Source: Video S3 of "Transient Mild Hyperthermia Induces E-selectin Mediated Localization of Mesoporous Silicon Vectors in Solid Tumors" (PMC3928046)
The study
The authors grow human breast cancer tumors in the mammary fat pad of athymic nude mice, warm them mildly (42°C for 20 min, near-infrared laser plus gold nanorods that have collected in the tumor), and use intravital microscopy to study blood flow and the build-up of injected silicon particles.

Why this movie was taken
It is part of the perfusion measurements. The tumor, SUM159 according to the text, is exposed by a skin flap in an anaesthetised mouse and imaged by laser scanning confocal microscopy during a bolus intravenous injection of 70 kDa FITC-dextran. Green is this tracer in the blood; vessels are not otherwise labelled. Single panel. The methods give a 4x objective, a field of 3.2 × 3.2 mm and acquisition at 30 frames per second; no clock or scale bar is visible in the frames supplied, and many frames are repeats, so playback timing is uncertain. Neither caption nor frames say whether this tumor was heated or how long after heating it was filmed.

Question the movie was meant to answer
How does the injected tracer pass through the tumor's vessels, where and when does its signal change, and do vessels differ in timing?

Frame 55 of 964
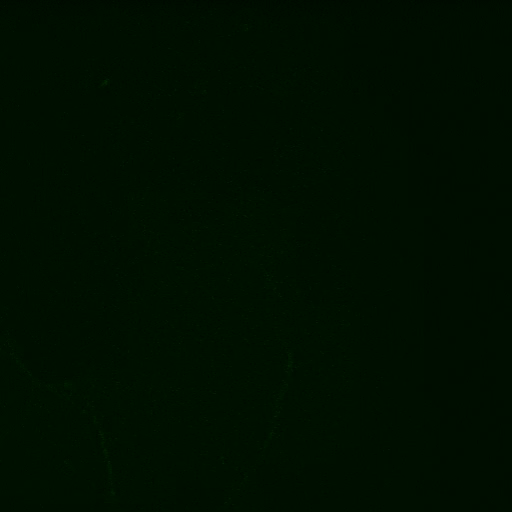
The system is the blood supply of a SUM159 human breast tumor growing in a mouse mammary fat pad. Host arterioles feed a network of tumor vessels that drains into venules. In tumors generally, these vessels are tortuous, unevenly connected and leaky, so neighbouring regions can receive blood at very different rates. The 70 kDa FITC-dextran bolus marks plasma. It is large enough to stay mostly inside vessels during a first pass, although permeable tumor vessels can let it escape over longer times. Each vessel should brighten when tracer-laden plasma reaches it, so arrival order and rise time report feeding routes and transit, while vessels without flow should stay dark.

At present the first dilute tracer is just arriving. The vessels were indistinguishable from background until shortly before this moment, so leftover tracer from an earlier injection or steady autofluorescence is unlikely. A long trunk on the tumor's right side and a straight vessel on its left now carry a trace of signal, and a still fainter vessel runs up from the straight one. No network shows between them. The faint haze there is mostly amplified background and should not be read as leakage. Flow direction and vessel type cannot yet be assigned.

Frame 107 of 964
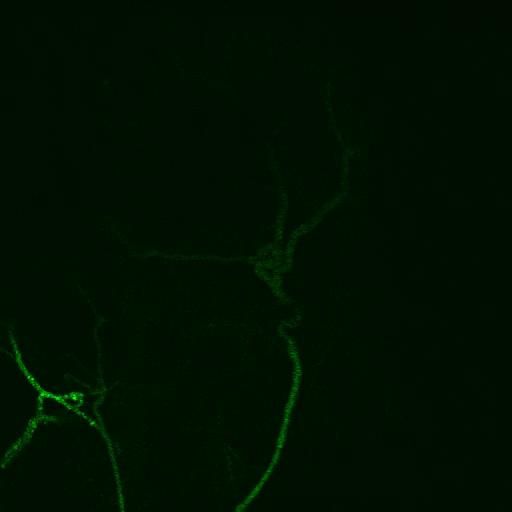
The bolus is entering through separate supply routes, and they fill on different schedules. A dilute leading front comes first: the long trunk on the tumor's right side and the slender straight vessel on its left carry it, and faint FITC-dextran then shows progressively farther along their branches. The concentrated plasma is only now starting up the trunk, which is brightest at its edge-of-field end and fades beyond its tight coil and the knotted branch point. It probably acts as a feeding arteriole carrying blood inward, though vessel depth could add to that gradient.

The looped, branching vessel beside the straight one stays faint during the leading front, then brightens abruptly and overtakes both feeders. Its signal drops sharply where it meets or crosses the straight vessel's upper part at a small loop, and the straight vessel was still near its faint early level while this happened. Its concentrated plasma therefore probably comes by a separate supply rather than from the visible straight vessel.

Most of the tumor remains dark: finer vessels and drainage are not visibly filled, and no leakage is evident.

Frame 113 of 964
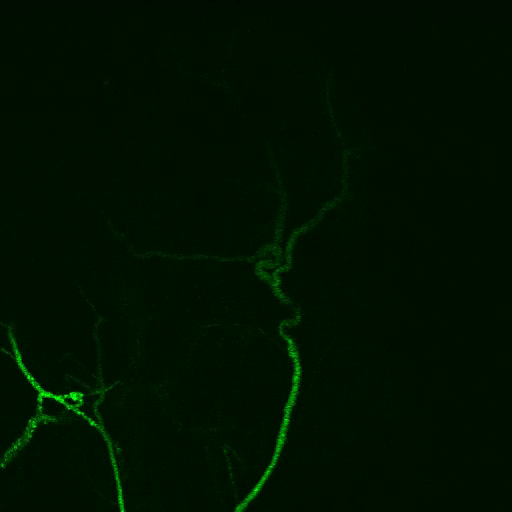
More concentrated tracer is entering both feeders from their edge-of-field ends, but it has not yet strengthened the signal in their outer branches. The right trunk brightens most between the field edge and its coil. FITC-dextran rises less in the knotted branch point and hardly at all in the three branches beyond. This uneven rise supports inward flow through a feeding arteriole and argues against a general gain change, although a small tissue or focus shift probably helps the knot's loops look sharper.

On the left, the straight vessel brightens below its meeting point with the looped vessel but stays faint above it. The brightening runs from the edge end toward the meeting point, so the looped vessel is unlikely to be emptying into this lower segment. The looped vessel and the granular vessel joined to it were bright before the straight vessel and are still rising, which again favours a separate supply that received the concentrated plasma slightly earlier.

A crossing twig and a hairpin vessel near the trunk strengthen slightly. Most finer vessels remain unfilled, with no clear drainage or leakage.

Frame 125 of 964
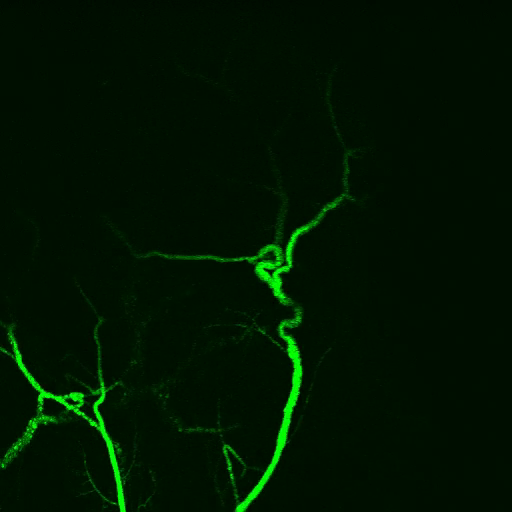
The main pulse of FITC-dextran has passed the right trunk's coil and knotted branch point and is dividing unequally. The trunk brightens first, then the knot, and then the left and right branches, so inward arterial flow is now well supported. The middle branch barely changes while its siblings overtake it, so it probably has slower flow, or it may only cross the knot. The trunk's core is near display saturation, so its timing is better judged from its unsaturated edges.

On the left, plasma runs up the straight vessel past the meeting point: the lower segment is now bright, and the pulse is just reaching the segment above. The looped vessel's arms and the granular vessel also keep brightening and are close to their peak, ahead of the straight vessel. Their different schedules support a separate supply for the looped vessel.

Fine side vessels now fill beside both feeders, including a twig meeting the trunk below its coil and the hairpin with its offshoot. A patchy segment between the feeders brightens too, but drainage and leakage remain unproven.

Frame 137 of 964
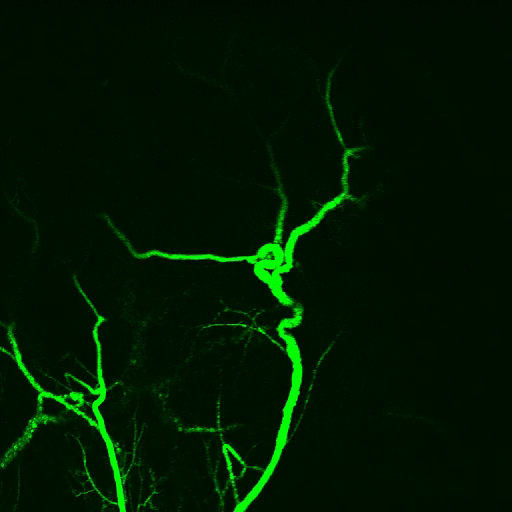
The bolus has moved from the feeders into their outer branches and fine twigs, so the tumor is still filling on the arterial side. FITC-dextran strengthens along the right trunk's left and right branches and reaches farther toward their tips. The middle branch now brightens too, more strongly near the knot than outward. This favours delayed, weaker filling from the knot over my alternative that it merely crosses there.

The trunk stays near saturation. Its coil keeps a dim bend although the vessel beyond is bright, so that bend probably dips out of focus rather than being blocked.

The straight vessel fills to its upper end, while the looped vessel and the broad granular vessel joined to it hold steady or fade slightly. Their different time course further supports separate supply. Fine twigs beside both feeders sharpen, including the star-shaped cluster, the hairpin's offshoot and a slender vessel alongside the trunk.

The patchy segment between the feeders roughly doubles its signal, especially in its speckled lower piece, so labelled plasma is still entering it. No clear venous return or spreading haze is seen, and large areas remain dark, either unperfused, not yet reached or out of focus.

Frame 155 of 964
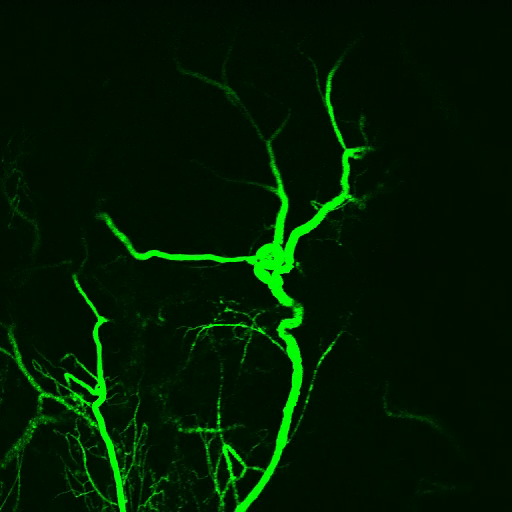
The tumor is still filling from its arterial side, and the lagging middle branch is now catching up. FITC-dextran strengthens along it from the knot outward, then shows in its side branch and distal fork, confirming that the knot feeds it on a delay. Longer path, higher resistance or both could explain the lag. The right and left branches also fill farther, and the right one gains small offshoots.

Plasma is now spreading into many more fine vessels. Dense twigs appear around the straight vessel, and the star-shaped cluster lengthens. Faint vessels far from both feeders also emerge, so some dark areas were simply late.

The looped and granular vessels fade while the nearby straight vessel stays bright and its twigs sharpen, making general focus loss or bleaching unlikely. They are probably clearing an earlier, shorter pulse as less-labelled blood enters; whether they are arterial or venous remains unresolved. The fine signal stays in discrete lines, so leakage is not evident, nor is clear venous return.

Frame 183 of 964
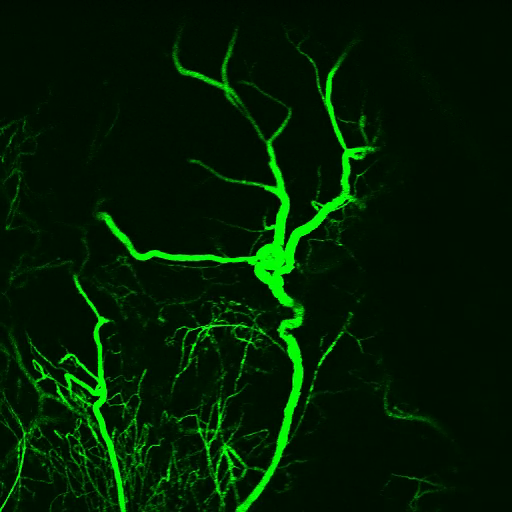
The tumor is moving from arterial branch filling into microvascular filling, and its feeders are just past their peak. The trunk's core is saturated, but its unsaturated edges near the inflow end have begun to dim, so less concentrated plasma is now entering. FITC-dextran meanwhile rises steadily along the middle branch into both arms of its distal fork, its long side branch and a curved offshoot, while the left and right branches change mainly near their tips. The middle branch's lag was therefore slow delivery, not absent flow. The gradual rise, without a sharp front, suggests the bolus was spread out by slow or uneven transit.

Fine vessels now form dense meshes around the straight vessel, the star-shaped cluster and the twig below the coil. Sparser ones emerge beside the right branch and far from both feeders, so supply is reaching these beds unevenly.

The looped and granular vessels fade further. The granular upper part of the patchy segment fades too, while its speckled lower piece holds steady. The looped and granular vessels are probably not yet draining the newly filled twigs, since outflow from those should raise their signal. Their earlier pulse remains unexplained. Clear venous return and leakage are still not evident, and wide areas between the upper branches stay dark.

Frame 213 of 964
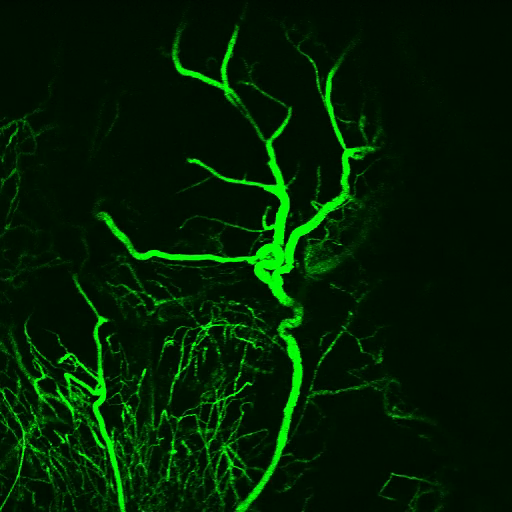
The tumor's exchange vessels are now filling in bulk, while its feeders carry less concentrated plasma than at their peak. The trunk's inflow end has lost about a sixth of its width-summed signal, a minimum because its core is saturated. FITC-dextran spreads through the beds between the two feeders, where isolated twigs below the coil and around the star-shaped cluster thicken into overlapping meshes. Beds left of the straight vessel fill too. The middle branch's forked end and long side branch strengthen further, and new offshoots appear, so this slow route is still receiving tracer. On the trunk's other side, a cross vessel emerges late and only sparse twigs fill, so delivery stays uneven.

A broad, granular signal grows steadily beside the knot, under the right branch. It is probably a wide, slow vessel or sinus-like bed, possibly early venous collection; a deeper capillary plexus or local leakage is not excluded. A straight vessel between the feeders also begins to show faintly. The left straight vessel's upper end dims clearly while the meshes brighten, as expected if its pulse is passing. Most mesh signal remains in discrete lines, so widespread leakage is not evident. The region between the upper branches remains mostly dark.

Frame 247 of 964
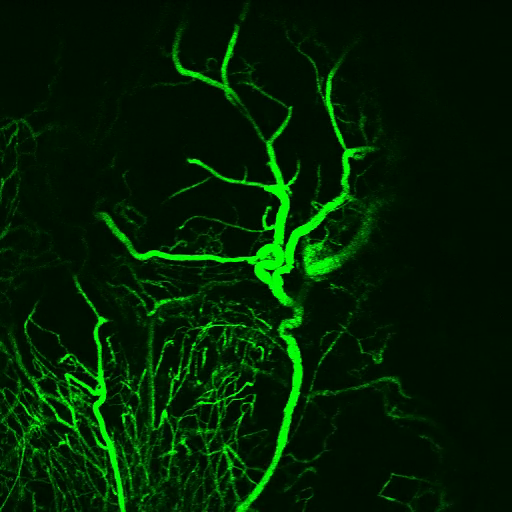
The tumor is entering its venous phase: plasma arriving by its arteries now carries less tracer while labelled plasma collects in wide, late-filling vessels. The granular bed beside the knot brightens and resolves into a broad, curved vessel under the right branch. Its late, steady rise and smooth, bounded course make a collecting vein likely and weaken the capillary-plexus and leakage alternatives. It brightens unevenly across its width, perhaps because tributaries deliver labelled and still-unlabelled blood side by side.

Between the feeders, the faint straight vessel strengthens into a continuous line and joins a brightening branch where several fine vessels meet. It filled after the surrounding meshes, so it is probably a collecting venule, though flow direction is not visible.

The upper branches and the left branch's tip dim slightly, consistent with passage of the bolus peak, and the trunk's inflow end stays below its own peak. Yet the cross vessel's outer end, twigs near the left branch's tip and small offshoots of the middle branch are still gaining tracer. Early drainage therefore overlaps with late filling, evidence of unequal transit times.

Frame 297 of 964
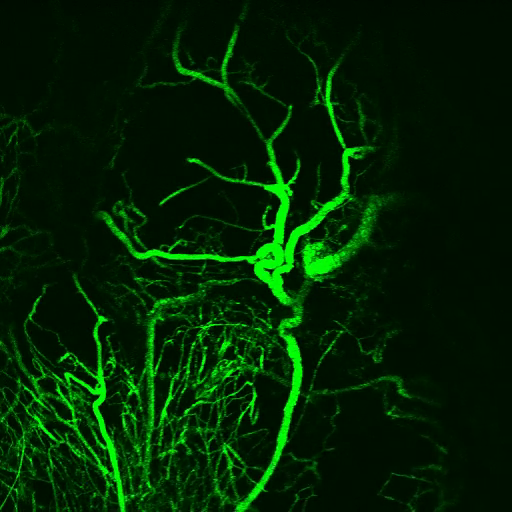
The tumor's venous side is now filling in earnest while its arterial branches ease off. Between the feeders, the straight vessel brightens steadily along its length, becoming a broad, continuous channel with the branch that bends into it. It keeps gaining FITC-dextran after the surrounding meshes have filled, which strengthens the collecting-venule reading. Its lengthwise streaks may be tributary streams that have not yet mixed, though its flow direction remains unproven. The broad curved vessel beside the knot also brightens and fills farther along its outer arm, as expected for a large, slow vein.

Late arterial-side filling continues. The middle branch's side twig lengthens, a looped tuft sharpens at the left branch's tip, and faint vessels appear beyond the upper branches. Meanwhile the upper branches dim slightly and the middle branch's curved offshoot fades, so the bolus is probably passing there. Neighbouring vessels are thus filling and clearing at once, evidence of unequal transit. A tangled patch grows denser within the mesh, but its signal still resolves into vessels, without clear leakage.

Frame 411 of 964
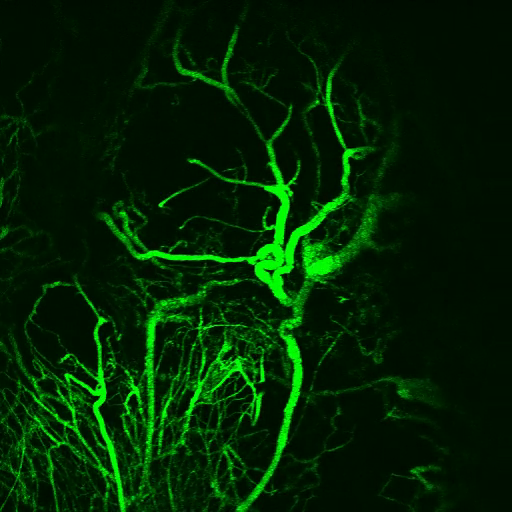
The tumor is now collecting labelled plasma from many beds at once, while its arteries, including the trunk's inflow end, slowly lose signal. Between the feeders, the straight vessel and its bent upper branch keep brightening and their streaks blend, as expected if later tributary streams carry more similar tracer levels. This further supports a collecting venule. Inside the mesh, the tangled patch brightens where fine vessels converge into thicker channels, probably small venules; slight haze among them leaves local leakage possible.

A thin arc above the left straight vessel shows very slow flow directly. Its label lengthens from a limb on the outer side toward the straight vessel's tip, advancing about 1.4 µm per frame, or roughly 40 µm per second if playback is in real time. Plasma is therefore probably creeping along this vessel.

Other late vessels appear beside early arterial ones: a second vessel along the left branch's tip, and a slender one between the middle and right branches. These are probably companion veins. The broad curved vessel gains signal in faint extensions beyond its outer arm and behind the trunk, while its bright pocket near the knot shrinks, perhaps as its streams mix. At the cross vessel's outer end, a wide granular patch emerges, probably a slow vein, though leakage is not excluded. Transit therefore remains very unequal.

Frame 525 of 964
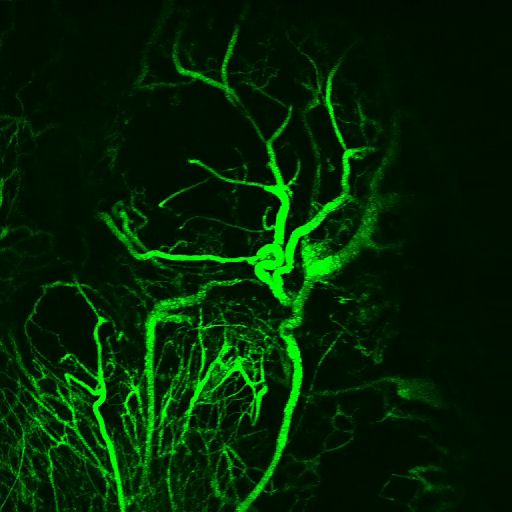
The tumor is approaching a more even distribution of tracer: its main arterial routes change little, while slow venous channels and late beds still gain labelled plasma. Between the feeders, the collecting venule holds steady, but a short tributary just below its bend brightens. In the tangled patch, the converging channels become thicker and more continuous, supporting small venules over local leakage, although faint haze persists among them.

Label in the thin arc passes over the left straight vessel's tip and starts down the far side at the same creeping pace. Its steady one-way advance across the straight vessel, without speeding up there, suggests it crosses rather than being filled from it. A dim, wide vessel strengthens along the trunk's inner side, probably a deeper companion vein. The patch at the cross vessel's outer end stays a broad, bounded shape, as a slow vein would, and nearby twigs now outline closed loops.

The middle branch's curved offshoot and some twigs near the straight vessel fade slightly. The arteries do not clear to dark, probably because recirculating FITC-dextran maintains a plasma level after the first pass; the trunk's inflow end holds at about a third below its peak or lower, since core saturation hides part of the fall. The region between the upper branches stays mostly dark, which may mean few vessels, poor perfusion or vessels out of focus.

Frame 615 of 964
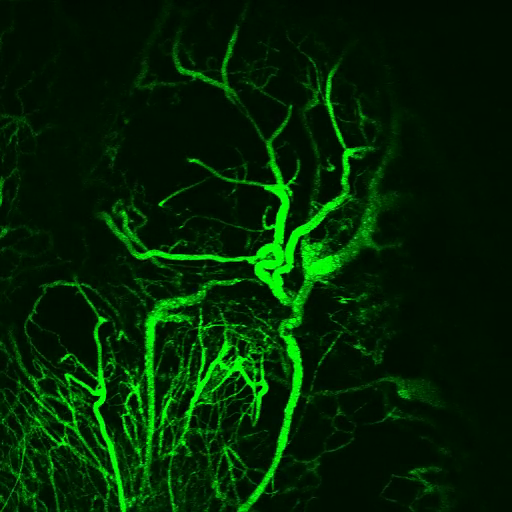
The tumor's circulation is close to a plateau: FITC-dextran is entering and leaving most vessels at about the same rate, as expected once the bolus has mixed into recirculating plasma. The arterial branches, the collecting venule between the feeders and the broad curved vein hold almost constant signal. The tangled patch and surrounding meshes shift only slightly, mostly within the range of small tissue or focus movements.

One slow vessel is still filling. Label in the thin arc continues down its far side, where signal rises while the rest of the field stays steady, so this plasma is arriving long after the first pass elsewhere.

In the steady vessels, signal now mainly reflects how much labelled plasma lies within the optical section, so vessel width and depth matter more than arrival time. A dark region between the upper branches does not by itself prove poor perfusion.

Fine vessels keep discrete edges and haze does not spread between them, so any leakage of the 70 kDa tracer is too slow or slight to detect here.

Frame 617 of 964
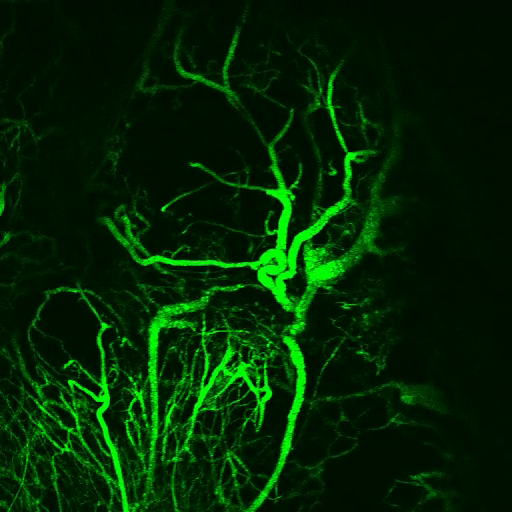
The tumor's circulation did not visibly change in this short interval; the tissue itself moved. Arteries, the presumed collecting venule and the fine meshes shift together in the same direction, about 40 µm around the feeders but only about 15 µm in the uppermost branches, and most keep nearly the same FITC-dextran signal. The tissue had been making only small, regular movements of about 3–6 µm every 20 or so frames, probably normal breathing. This far larger jump is more likely a gasp or muscle twitch in the anaesthetised mouse. Its unevenness could reflect tissue stretching or movement during the scan.

The trunk's coil now shows a clearer break at its dim bend, but the arterial segments on both sides remain bright. This fits my earlier view that the bend dips out of the optical section; a vessel suddenly blocked there should in time starve the knot and its branches, which have not dimmed appreciably. The broad curved vein also looks slightly fainter, but a small change of depth explains this as well as tracer washout. The plateau therefore stands, with no evidence of new filling, clearance or leakage.

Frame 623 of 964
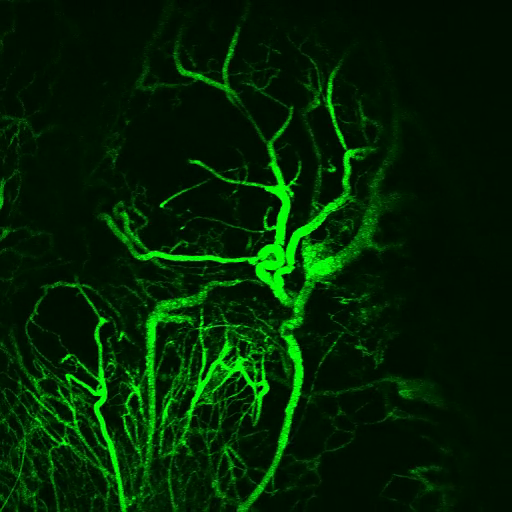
The tumor's circulation remains near its plateau, and the main event is the recoil of the tissue from its sudden jump. The arteries, the presumed collecting venule and the fine meshes return together to within about 5–6 µm of where they had been. The part nearest the feeders' inflow ends springs back first, while the upper branches are still displaced, and then these return too. Such a lag probably arises because the tissue moved while the image was being scanned line by line, so lasting stretch or tilt need not be invoked. An excursion that reverses within a few frames fits a gasp or twitch and argues against the skin flap gradually relaxing.

As the tissue returns, the dim bend in the trunk's coil looks more continuous again. A gap that closes this quickly, with the knot and its branches bright throughout, is better explained by the bend moving relative to the optical section than by a blockage clearing.

The bright pocket of the broad curved vein weakens slightly and some fine twigs fade. With the depth changing, this cannot be read as FITC-dextran washing out. No new vessel fills, and no haze spreads from the existing ones.

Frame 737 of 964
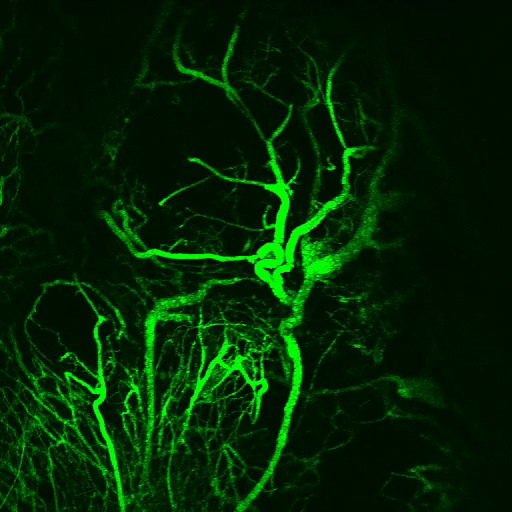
Most of the tumor's circulation holds its plateau: plasma FITC-dextran is probably well mixed by recirculation, so inflow and outflow nearly balance in most vessels. The knot, its main branches, the presumed collecting venule and the converging channels in the tangled patch keep almost the same signal while the tissue settles a few micrometres from its earlier position.

A few slow vessels are still filling. The arc above the left straight vessel brightens strongly in the lower part of its descending limb, completing a label front that has crept along it since the venous phase. Its position at the end of that advancing front makes late arrival of labelled plasma more likely than a change of depth. The dim companion vessel along the trunk's inner side also gains a little.

Some twigs between the straight vessel and the collecting venule weaken. Such small opposite shifts could come from a slight change of depth, although slow local clearance is possible.

The dark spaces between fine vessels do not brighten, and the granular patch at the cross vessel's outer end stays bounded. This continues to favour a slow vein there over spreading leakage, without excluding slow escape of the tracer.

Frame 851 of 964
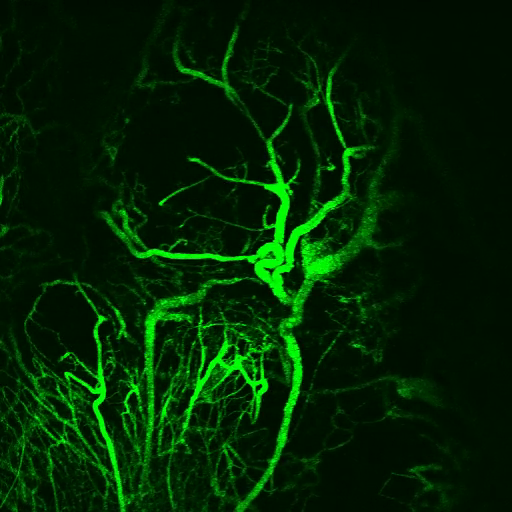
The tumor's circulation stays on its plateau, with FITC-dextran apparently still recirculating through vessels that have already filled. The trunk, knot, main branches and converging channels in the tangled patch keep nearly the same signal. The tracer therefore remains in circulation well after its first pass, but the recording is too short to say anything about how fast the body clears it.

The lowest end of the thin arc still gains a little label. The vein-like patch at the cross vessel's outer end and some twigs at the tumor's far left weaken slightly, while loops below the cross vessel and twigs between the upper branches look crisper. Such mixed changes fit a small shift in depth better than general washout, although slow local clearance remains possible.

The broad curved vein appears to meet the trunk just above its coil. It probably only crosses there: a wide direct shunt should have filled it early, whereas it filled late. The spaces between fine vessels stay dark, so no detectable leakage has accumulated.

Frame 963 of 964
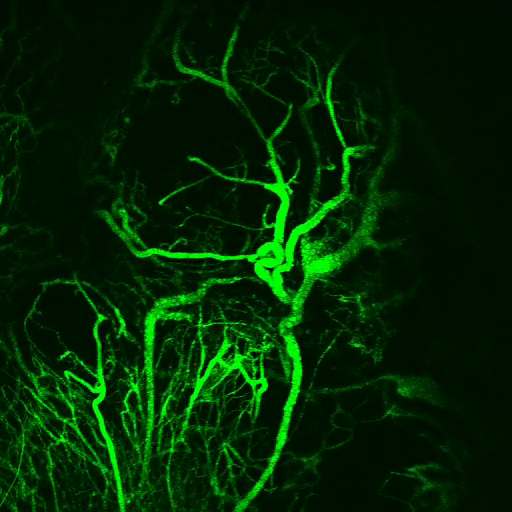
The tumor's circulation ends the movie on its plateau, with recirculating FITC-dextran still filling arteries, exchange vessels and the presumed veins together. The knot, its branches and the collecting venule keep nearly the same signal. Twigs between the upper branches sharpen slightly while parts of the tangled patch weaken, mixed changes that again suggest a small depth shift rather than washout.

The haze between the patch's converging channels does not spread and looks slightly weaker, so out-of-focus small vessels probably explain it better than accumulating leakage. Slow escape of the tracer remains possible.

Vessels clearly differed in timing: feeders filled first, then their branches, the meshes and finally the wide vein-like channels, with the middle branch lagging. The looped vessel's early, brief pulse stays unexplained. Without a known heating state or comparison tumor, this pattern cannot be attributed to warming.

